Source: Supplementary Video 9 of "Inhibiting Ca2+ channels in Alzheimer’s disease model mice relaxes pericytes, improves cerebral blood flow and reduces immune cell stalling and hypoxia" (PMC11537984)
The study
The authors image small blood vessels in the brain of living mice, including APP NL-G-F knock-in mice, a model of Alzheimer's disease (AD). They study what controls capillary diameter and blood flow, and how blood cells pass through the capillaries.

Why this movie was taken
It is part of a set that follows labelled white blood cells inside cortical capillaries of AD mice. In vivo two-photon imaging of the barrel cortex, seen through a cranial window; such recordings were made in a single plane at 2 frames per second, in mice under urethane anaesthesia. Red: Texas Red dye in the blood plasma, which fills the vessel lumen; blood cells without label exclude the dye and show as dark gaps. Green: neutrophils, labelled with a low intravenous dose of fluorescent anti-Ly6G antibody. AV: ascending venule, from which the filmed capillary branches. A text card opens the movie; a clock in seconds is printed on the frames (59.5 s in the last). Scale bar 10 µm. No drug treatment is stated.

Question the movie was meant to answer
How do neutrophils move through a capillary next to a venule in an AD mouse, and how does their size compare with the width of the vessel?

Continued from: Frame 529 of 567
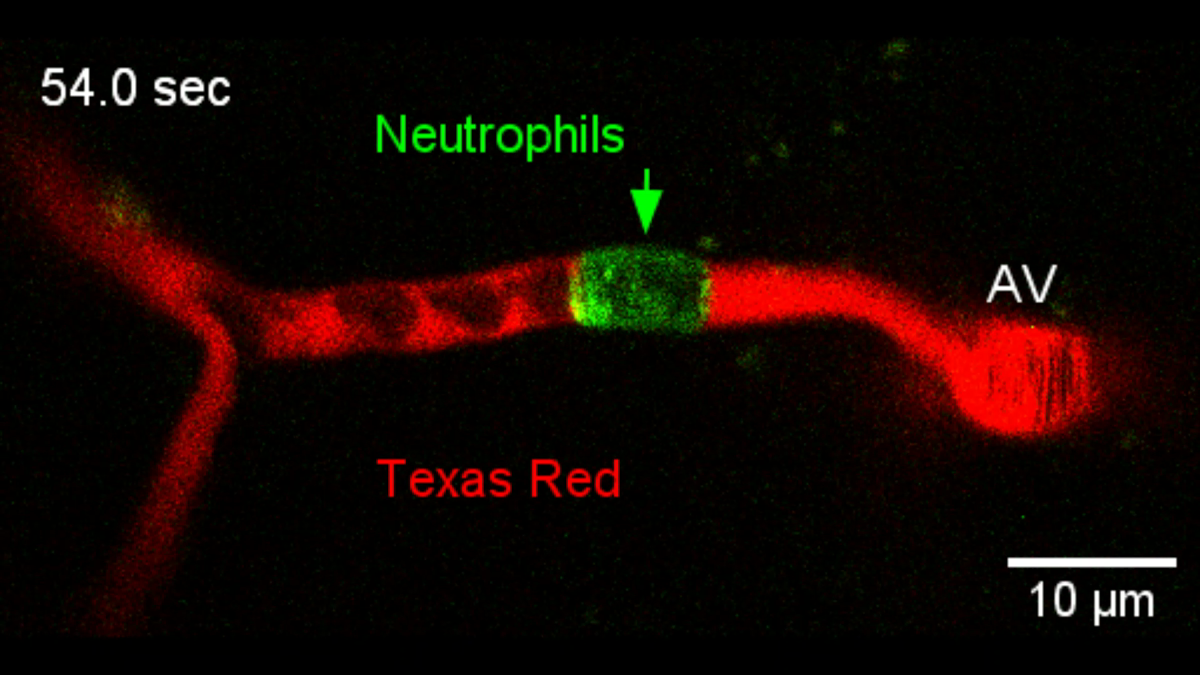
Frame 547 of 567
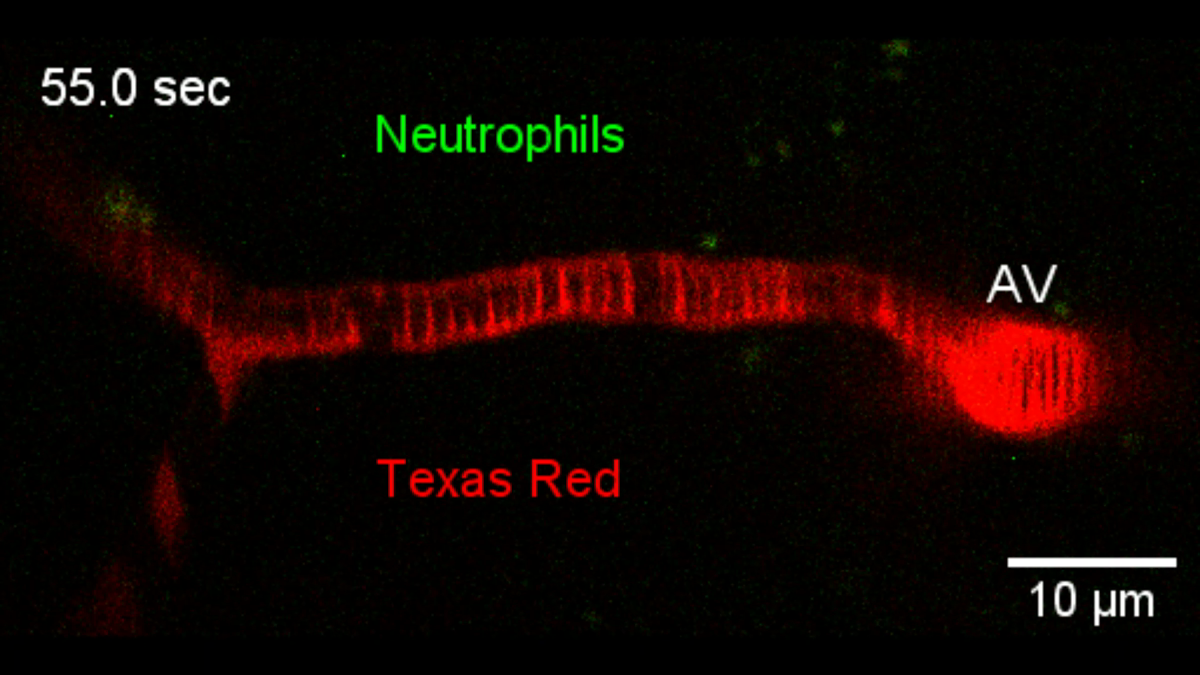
The third neutrophil has left the capillary, and brisk flow returns at once. By 54.5 s its segment is clear of label and faint Ly6G streaks overlap the Texas Red inside the venule, gone again by 55.0 s. They are probably the neutrophil being swept away, which adds to the view at 44.0 s as evidence that these cells discharge into the venule. Its rear therefore covered at least 20 µm in half a second, so it sped up as resistance near the outlet fell.

Closely spaced dark bars, changing between images, fill the whole segment, probably the queued red cells running through once the plug was gone. The side branch switches from unbroken plasma to slanted gaps, so cells move there again too. The lumen where the neutrophil sat is about as wide as in earlier brisk flow, again with no lasting narrowing.

All three visible transits took roughly 1 to 4 s, so each is a brief mechanical plug; a longer hold upstream, out of view, is not excluded.

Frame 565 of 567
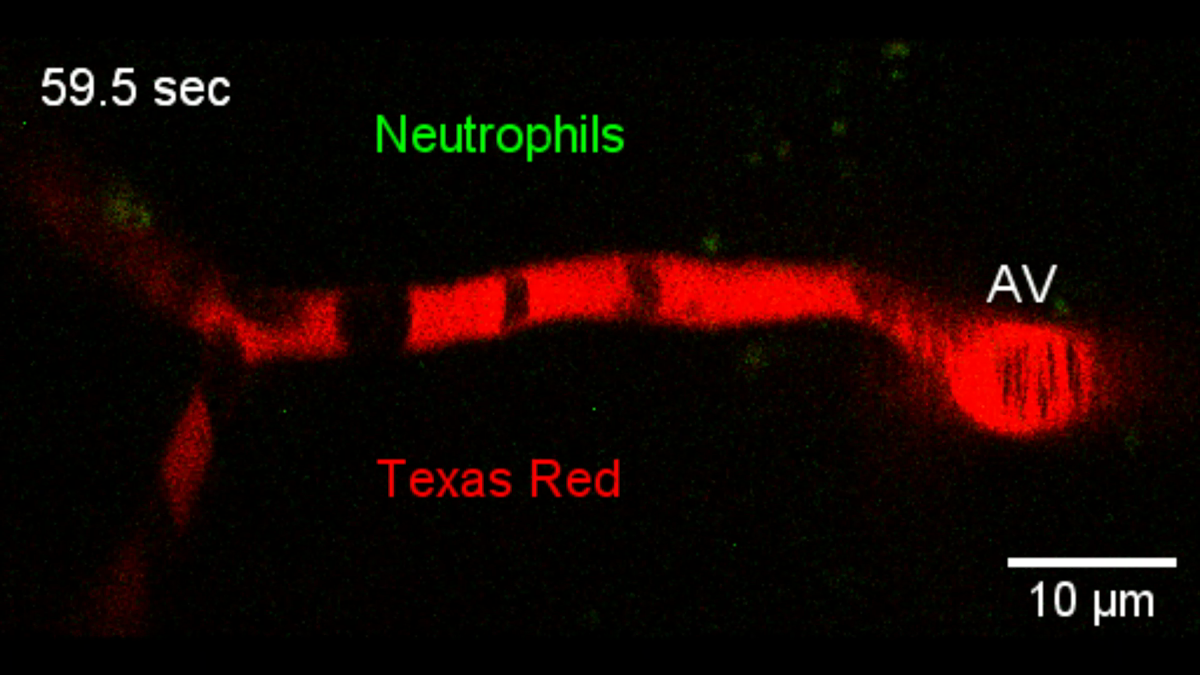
Flow through the capillary keeps dipping for moments, although no Ly6G-labelled neutrophil is in view. After brisk bars at 55.5 and 56.0 s, plasma fills the upstream branch and fork end at 56.5 s; at 57.0 s plasma lies at both ends with bars between; at 57.5 s it remains only near the venule. Read from the venule toward the fork, this is two dips about half a second apart, each followed by recovery. A broad, unlabelled gap lies near the outlet at 57.0 and 57.5 s.

Dense, changing bars still fill the segment at 59.0 s; by 59.5 s it holds long plasma stretches and three main gaps. Two, about 1.5–2 µm long, are probably single red cells still moving; the third, about 4.5 µm, fills the lumen and could be packed red cells or an unlabelled white cell, like the gap at 42.5 s. The venule keeps its fine bars, so the slowing is local, and the lumen has not narrowed. The recording ends here.

Several slowings therefore cannot be assigned to a visible neutrophil. Overall, neutrophils about 4.5 µm wide repeatedly and reversibly plugged a lumen of about 3.4 µm, for seconds each, rather than one cell stalling for long.

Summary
Two upstream branches join at a fork, and this capillary drains them into an ascending venule. Red cells usually fold through it quickly, but neutrophils must elongate to pass. From 0.5 to 17.0 s flow was brisk, apart from a dip at 9.5–10.0 s. At 17.5 s a Ly6G-labelled neutrophil was just short of the fork and flow had slowed several-fold; it entered at 18.0 s, crept until 20.5 s, reached the outlet at 21.5 s and was gone by 22.0 s. A second, seen from 43.0 s, took about 1 s to reach the venule. A third, seen from 52.0 s, crept at the fork, slid along the capillary at 53.5–54.0 s, and probably entered the venule at 54.5 s.

Inside the capillary each probably acted as a slow piston, and red-cell flow rebounded after it left. While a neutrophil was still in its upstream branch, the side branch probably kept the capillary supplied, so flow slowed without stopping. Once the first cell plugged the capillary, side-branch blood was trapped, then probably turned back up the other branch. The venule's changing fine bars show that the slowing was local.

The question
The movie answers partly. The neutrophils elongated and moved in jerks, the first and third braking near the fork, and all leaving fast into the venule (18.0–21.5, 43.0–44.0 and 52.0–54.5 s). Within the capillary they were about 8–17 µm long, the fast ones probably foreshortened by the scan, and 4.3–4.6 µm wide at half their peak signal, against 3.2–3.6 µm for the plasma column on the same measure. The mismatch of about 1 µm is small: Ly6G lies on the cell surface, and Texas Red may not fill the glycocalyx.

The title's "prolonged stall" is not clearly seen: visible transits lasted 1–4 s, although that is long for such a short segment. Adhesion, longer holds upstream and any AD-specific effect remain untested, because there is no control mouse here.

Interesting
Three neutrophils, probably different cells, appeared within about 35 s. At typical mouse counts and flow, I would expect roughly one every minute or few, so a shared upstream hold-up may release them in groups. Confidence is low, since the movie was selected; longer recordings with blood counts and upstream imaging would test it.

Neutrophils seemed wider than the plasma column, yet it looked unchanged after they passed. Reversible glycocalyx compression or wall stretch could explain this. The return is fairly sure; the mechanism is not. Labelling glycocalyx and endothelium, with enzymatic glycocalyx removal, would separate them.

Flow also slowed with no labelled neutrophil in view at 0.0, 9.5–10.0, 42.5, 56.5–57.5 and 59.5 s. Each time a broad, Ly6G-negative gap crossed the lumen, and at 0.0, 42.5 and 59.5 s it excluded plasma about as fully as a neutrophil does. Other white cells, unlabelled neutrophils or packed red cells could be responsible, so Ly6G alone may undercount plugs. The slowings are fairly sure, the cause unknown; fast volumetric imaging with a pan-leukocyte label and arteriole flow measurements would help.

